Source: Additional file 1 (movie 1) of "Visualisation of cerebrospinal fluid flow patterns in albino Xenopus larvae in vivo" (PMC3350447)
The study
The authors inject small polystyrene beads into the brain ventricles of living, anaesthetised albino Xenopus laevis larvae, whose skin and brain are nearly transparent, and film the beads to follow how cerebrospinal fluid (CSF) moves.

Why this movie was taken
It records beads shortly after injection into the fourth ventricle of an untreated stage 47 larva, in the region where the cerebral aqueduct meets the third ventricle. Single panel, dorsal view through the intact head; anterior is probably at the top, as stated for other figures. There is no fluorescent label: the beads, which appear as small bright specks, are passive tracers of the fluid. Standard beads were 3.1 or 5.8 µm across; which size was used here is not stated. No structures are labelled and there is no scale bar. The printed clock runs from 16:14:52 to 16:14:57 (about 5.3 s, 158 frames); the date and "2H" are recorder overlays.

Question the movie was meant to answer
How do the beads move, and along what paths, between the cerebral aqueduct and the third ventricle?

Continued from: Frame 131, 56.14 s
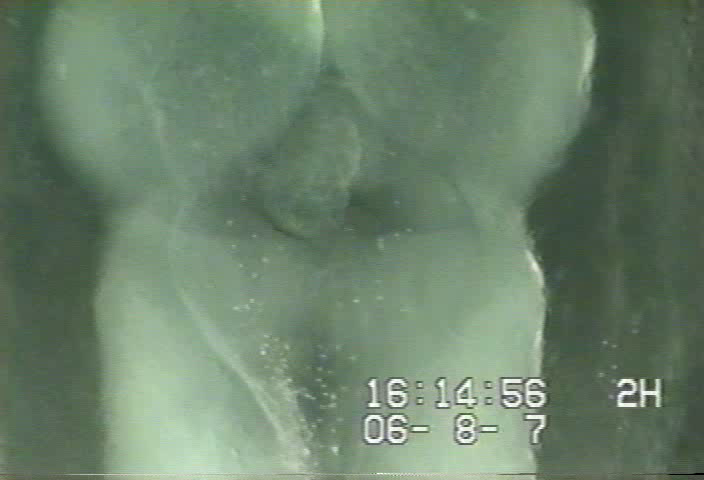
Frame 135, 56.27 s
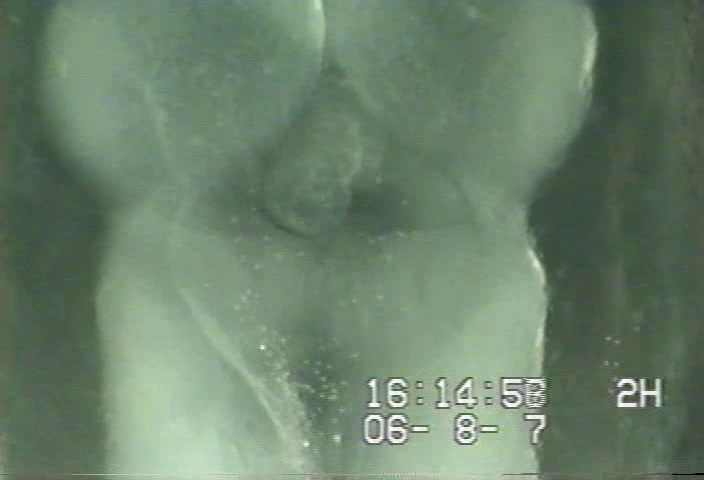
CSF is again crossing briskly behind the oval body, while the fluid beyond it moves at moderate to slow speeds. The faint streak near the caudal edge does behave like a tracer entering the crossing. It smears outward and slightly backward toward the slower beads ahead, faster than they move, although it fragments into specks and cannot be matched exactly. The drawn-out bead keeps moving backward and slightly outward, still about twice as fast as the brightest aqueduct bead, and the farthest-forward bead keeps drifting outward. Farther back, the innermost return bead continues toward the midline while its neighbours barely move, so the return stream bends inward only along its inner edge, as a rotating current would.

On the inflow side, the brightest aqueduct bead and the loose group ahead of the crowd both advance, and the flank bead beside the oval body runs inward toward the passage. New specks appear close behind that body, near the midline, so the crossing is probably still being fed. Fast and slow fluid again coexist, consistent with steady, locally patterned driving, probably ciliary.

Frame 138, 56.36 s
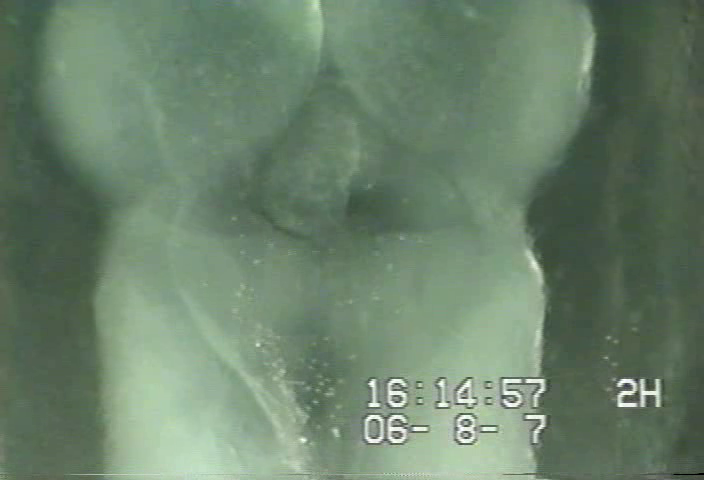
CSF keeps its opposing streams through this short interval, while the brisk crossing behind the oval body is no longer traceable. The smeared tracer near the caudal edge breaks into faint specks almost at once and leaves no bead that can be followed, probably because it has left focus; this is not evidence that the crossing stopped.

Beyond it, the drawn-out bead keeps moving backward in even steps, somewhat faster than the brightest aqueduct bead moves forward. The two beads nearer the caudal edge also ease backward, the outer one outward as well. This fits recirculating flow, though beads at unknown depths cannot show that equal volumes pass each way.

The loose group ahead of the crowd still creeps forward. Farther back across the midline, the innermost return bead edges farther inward while its neighbour stays almost in place, consistent with the return stream bending along its inner edge. Steady ciliary driving fits, but this interval does not test it.

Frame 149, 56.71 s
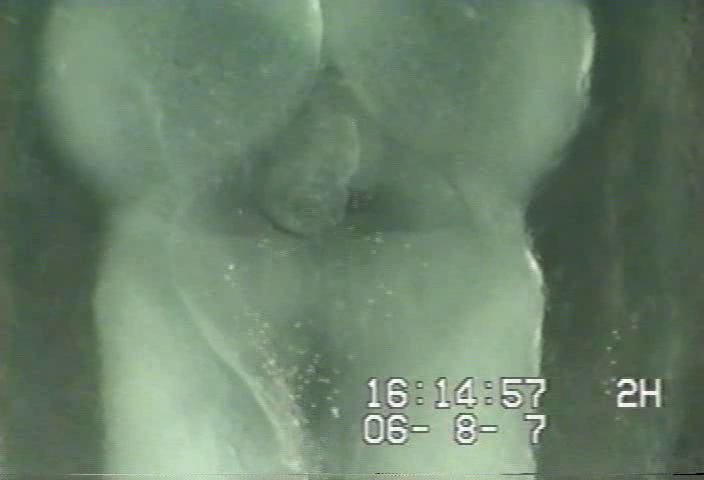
CSF keeps streaming forward beside the aqueduct and backward across the midline, at closely matched speeds. Ahead of the crowd, one bead of the loose group brightens while moving forward and outward throughout, slightly faster than the brightest aqueduct bead behind it. Over the same time, the drawn-out return bead runs almost straight backward by about the same distance, as does another farther outward, whereas a neighbour nearer the caudal edge only creeps. Such steady, simultaneous opposite motion again argues against a ventricle-wide pulse and fits persistent local driving, probably by cilia.

The crossing evidently still runs: streaks appear behind the oval body, then a small group of specks emerges at its caudal edge on the return side, though individual beads cannot be matched. On the inflow side, faint beads drift inward toward this passage.

The innermost return bead keeps edging inward and slightly backward, and the bead behind it now leans inward too. The return stream therefore curves toward the midline as it slows, though no single bead is seen to close the loop.

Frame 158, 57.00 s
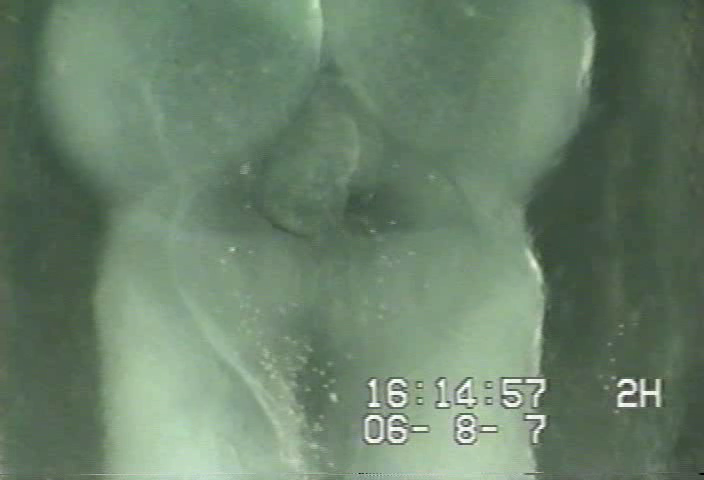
CSF is still running forward from the aqueduct into the third ventricle, and its outer lane now bends slightly inward as it nears the oval body. The bright bead from the loose group ahead of the crowd keeps an even forward pace, but its earlier outward drift has ended and its last steps lean toward the midline. A fainter bead beside the oval body's caudal flank also drifts forward and inward, more slowly. The first path fits fluid curving around the front of a recirculating current, although that bead has not yet crossed.

Across the midline, small beads leave the oval body's edge and shift outward in steps several times longer than the aqueduct bead's, so the fast crossing persists, here somewhat farther forward than before. The older return beads dim but still run backward, and the one that had gone straight back now leans inward, so the return limb curves toward the midline.

Late in the interval a bead appears beside the oval body on the inflow side and runs outward and backward along its flank, so tracer is again returning from the forebrain. Steady inflow beside a faster crossing still favours local, probably ciliary, driving.

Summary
In this stage 47 larva, CSF turns as a gyre in the third ventricle, just in front of the aqueduct and behind the oval body, probably the choroid plexus. From the first frames, beads run forward from the aqueduct along one side, cross the midline behind the oval body and run backward on the other. They speed up several-fold into the crossing and slow beyond it. One bead followed from 52.0 s passed through inflow, turn and crossing (54.8 s) into the return stream (55.3 s). Others bend back toward the midline and rejoin the crossing from behind (52.6–53.3, 54.6–55.3 s). Tracer also comes backward from between the hemispheres along the oval body's flank to feed the crossing (52.8–53.6 s). Side eddies turn some beads forward beside the oval body (55.3–55.7 s) or backward at the outer edge of the inflow (55.66 s). Times are frame labels; the printed clock runs about half a second ahead.

The streams never reverse together, which argues against one ventricle-wide pulse; a weak pulsation could be missed. Ependymal cilia drive CSF in Xenopus tadpoles, and removing the heart did not change flow at stage 46 (PMC7731788), so cilia are the probable driver, with walls steering. Cilia are not visible here, and injection pressure may contribute.

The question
The movie answers it well for the plane in view. Beads do not move as a plug or back and forth: they enter forward from the aqueduct, cross behind the oval body, return backward and partly recirculate, with exchange toward the lateral ventricles in front. The full circuit is pieced together from overlapping paths; no single tracer completes it, and many fade, probably by changing depth. The view gives no depth, calibrated speeds or cause, so whether returning beads leave through a deeper, backward layer of the aqueduct is not shown. At 5.3 s it is too short for slower cycles.

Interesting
1. CSF crosses fastest just behind the oval body. The legend of the study's second movie also reports faster flow near the choroid plexus, so plexus cilia may be the pump, although narrowing could also speed the fluid. I am sure of the speed pattern, unsure of its cause. Three-dimensional tracking with cilia staining and high-speed imaging would separate these.

2. Inflow and return occupy opposite sides. Two stage 48 movies of this study turn in the same sense on screen, so injection or head tilt in this larva is an unlikely full explanation; a left–right bias in ciliary beating or ventricle shape is possible. I am fairly sure the pattern recurs, unsure why. Larvae with reversed asymmetry would test it.

3. Several beads stalled and slipped backward at the outer edge of the inflow, one after being carried all the way through the aqueduct (55.66 s). A backward lane along the wall could retain solutes and prolong their contact with it. I am fairly sure of the reversals, unsure whether they are an eddy or a deeper layer. Fast volumetric imaging and dye washout, with and without ciliary beating, would test this.

